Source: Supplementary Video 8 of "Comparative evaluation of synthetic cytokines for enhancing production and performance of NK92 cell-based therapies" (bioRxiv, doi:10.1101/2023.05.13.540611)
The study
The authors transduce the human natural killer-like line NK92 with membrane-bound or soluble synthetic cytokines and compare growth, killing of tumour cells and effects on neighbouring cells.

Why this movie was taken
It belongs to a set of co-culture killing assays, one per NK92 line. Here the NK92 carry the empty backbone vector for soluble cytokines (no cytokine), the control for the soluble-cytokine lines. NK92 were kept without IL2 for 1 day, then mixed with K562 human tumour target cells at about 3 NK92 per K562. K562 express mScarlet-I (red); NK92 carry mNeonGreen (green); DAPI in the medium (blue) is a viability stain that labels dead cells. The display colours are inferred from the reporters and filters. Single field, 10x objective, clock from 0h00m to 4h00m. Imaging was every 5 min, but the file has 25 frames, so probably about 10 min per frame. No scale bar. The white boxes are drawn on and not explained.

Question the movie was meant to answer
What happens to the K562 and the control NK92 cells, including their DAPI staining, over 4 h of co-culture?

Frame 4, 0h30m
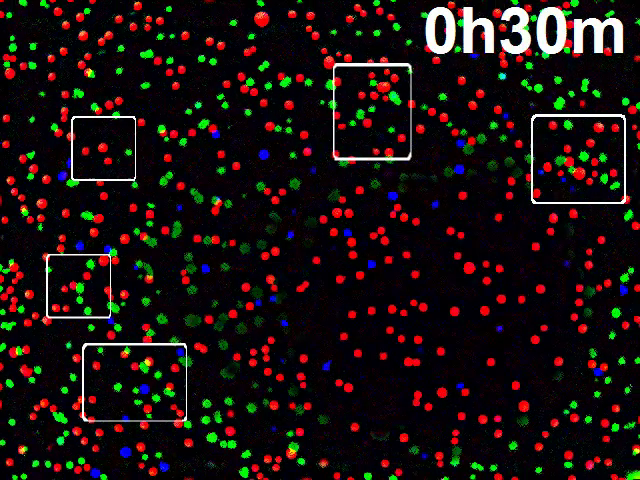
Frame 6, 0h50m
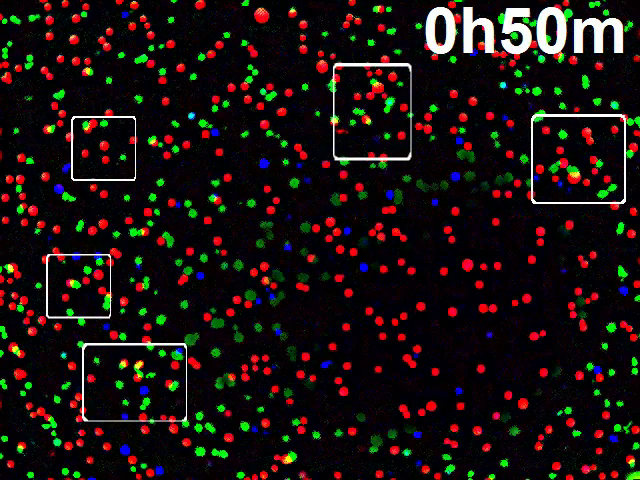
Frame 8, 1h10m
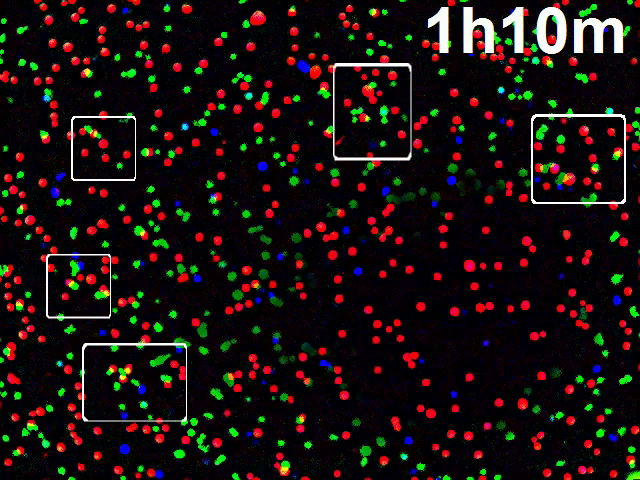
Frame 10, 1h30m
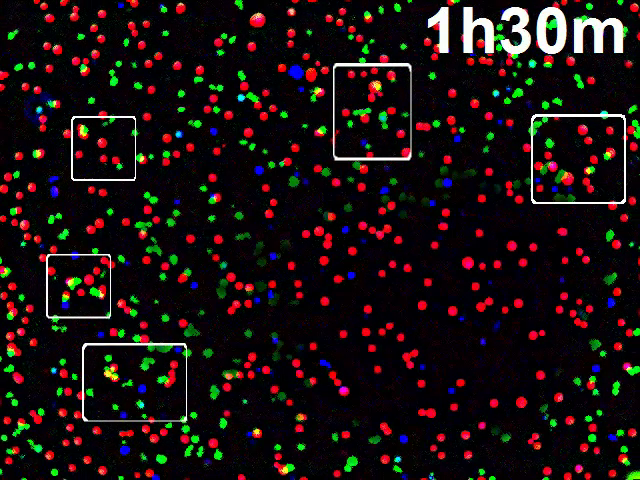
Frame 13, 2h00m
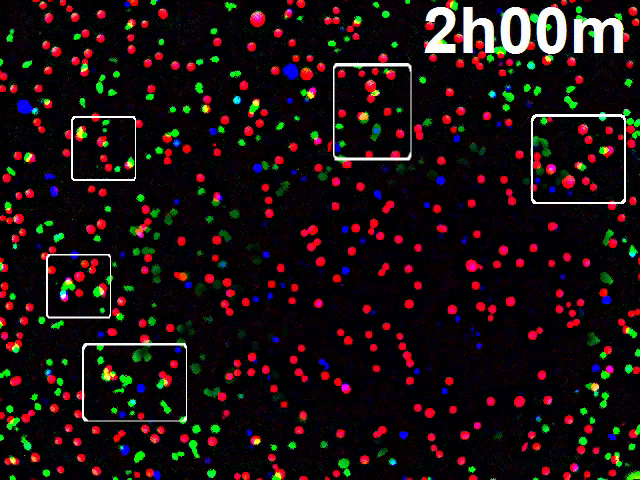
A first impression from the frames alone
Slow, graded DAPI uptake by nearly the whole K562 population, with shape and mScarlet-I kept. Seen: the DAPI tinge rises in almost all K562 from the first half hour, with no sharp division into bright and dark cells, while the cells stay round and mScarlet-I-positive. The earlier notes put the median stain above four times its starting value, a fall of only about 5% in mScarlet-I-positive K562, and no such rise in the companion K562-only movie. Known: one-on-one perforin killing should give abrupt, scattered positives near NK cells. Inference: something shared across the well may make targets slightly permeable to a small dye. Candidates are ATP or other material from dying NK92 opening dye-permeable channels, a soluble NK92 product, or sublethal membrane damage. More dye, evaporation or different display scaling in this well is the dull alternative and remains quite possible.

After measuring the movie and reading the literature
Death dye slowly seeps into most tumour cells
In one control well, a blue dye meant to mark only dead cells slowly built up in 148 of 161 tracked tumour cells, which kept their shape and red protein, so faint blue there should not be read as killing; why it happened is untested, but a problem with that well or its imaging is likelier than an attack by the killer cells.

What could not be tested comes first. The cause needs raw DAPI images with exposure data, a K562-only well under the same dye and light, and an unimaged sister well; none is available. A test of whether NK92 leak as well was run but left five isolated NK92 at the end, too few to rely on. What follows is therefore firm on the staining and tentative on why.

DAPI is used here as a death stain: intact cells should exclude it and a killed cell should light up abruptly. In Video 8, 148 of 161 tracked K562 instead gain blue over four hours. Median core blue rises from 12 to 106 as one broad population, while K562 number (253 at frame 2, 243 at frame 25), size and near-saturated mScarlet-I hardly change. Most near-complete tracks are almost straight lines (97 tracks, median R2 0.92) and the blue is central. Not all cells fit: 13 of 161 barely rise, and 41 of 136 strong risers take over half their rise in a single 2-frame step. Already-dead cells and background do not brighten overall, so a creeping display gain is unlikely.

None of five other movies shows it; strong risers are 0 of 187 in K562 alone and at most 10 of 99 in a co-culture. 

The first reader's idea of a cause shared across the well is partly supported. Where green is readable, contact-rich and contact-poor K562 rise alike (86 and 79, p 0.67), whereas the same test detects contact killing in Video 14 (34 and 11, p 0.0004), though not in Video 9. But late K562 beside NK92 are somewhat more often bright (0.63 against 0.50), so ordinary contact killing probably adds to the background rise. That NK92 products cause the rise is not shown: Video 9 has more early blue-only objects without it, and the backbone line inhibits K562 only about 8-28% after 20 h at this ratio, read by eye.

My best reading, at about 65% and by inference, is slow entry of a semi-impermeant dye in a well differing in dye, light or cell condition. Against it, Methods list one protocol, there is no central light-dose pattern, and in sperm three hours in DAPI did not alter permeability (PMC12537599). A fixed display stretch and an NK92-derived factor remain possible. 

The paper, in the passages, Figs 1, 3 and 5 and the supplement passages examined, does not mention it. The nearest opened papers already say DAPI may enter live cells or pass P2X7 channels. The practical point is narrow: faint blue in Video 8 K562 should not be scored as kills without a threshold and a matched no-effector well.

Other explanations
1. Shared NK92 product, or ATP from dying NK92, makes targets dye-permeable: about 14%. For: uniform across the field; absent in K562-only; P2X7 passes DAPI in mast cells (PMC6381076). Against: absent in four other co-cultures, including Video 9 with 67 blue-only objects at f4 versus 41 here; published entry needed 0.1-1 mM ATP within 2 min. K562 P2X7 was not established. 
Whether NK92 also leak, which would argue against a target-specific effect, is only suggested. All visible NK92 rise 14 to 53 (n=156 to 34), but with NK92 well away from K562 and in the readable zone it is 27 (n=4), 17 (n=7) at f4, to 51 (n=5), against 16 to 31 in Video 9 and 17 to 32 in Video 14: too few cells, and both comparisons also rise. 
2. Contact damage (perforin) as the main cause: about 7%. The small near/far difference favours a contribution; the large rise in distant cells argues against it as main cause. 
3. Fixed display stretch exaggerating an ordinary slow leak: about 11%. Other movies rise by 7-20 levels, this one by 94; raw data needed. 
4. Focus or red bleed-through: about 1%; red is flat, blue central. But Video 4 does defocus (red 240 to 199), weakening it as a control. 
5. Synchronous death: about 2%; K562 stay round, red and countable.

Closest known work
Nearest opened: PMC12537599 (passages): calls DAPI semi-permeable, needing adjusted concentration and time, and says it might penetrate live cells. Same: the caution. Differs: sperm, flow cytometry, and 3 h with dye did not change permeability there, which goes against simple leak. 
PMC6381076 (opened at passages): ATP drives P2X7-dependent DAPI entry into mast cells within 120 s. Same: population-wide graded DAPI entry. Differs: added ATP, minutes, mouse mast cells. 
PMC11567556 (search opening only): phototoxicity in organoid imaging; no DAPI uptake claim seen. 
PMC3691166 (search opening only): real-time cytotoxicity with propidium iodide; drift not checked. 
Left as new: only the documented case, slow near-population-wide DAPI uptake by K562 in one NK92 co-culture field. Six short word searches are a limited test.

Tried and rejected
Creeping display gain: unlikely from 29 dead-cell tracks and falling background, though saturation limits the test and 3 of 5 unsaturated dead cells brightened. Red spill: rejected as cause of the rise, though it contaminates frame 1. Central light hot spot: no sign; blue is slightly higher away from field centre (rho 0.17), which speaks against, but does not exclude, a light-dose cause; there is also a left-right trend (rho 0.25 with x). Population mean hiding staggered steps: rejected for most cells, not for 41 of 136. Early claim that NK92 clearly leak too: downgraded after the isolated-NK92 test left 5 cells. Two segmentation scripts failed on bordered movies and were replaced.

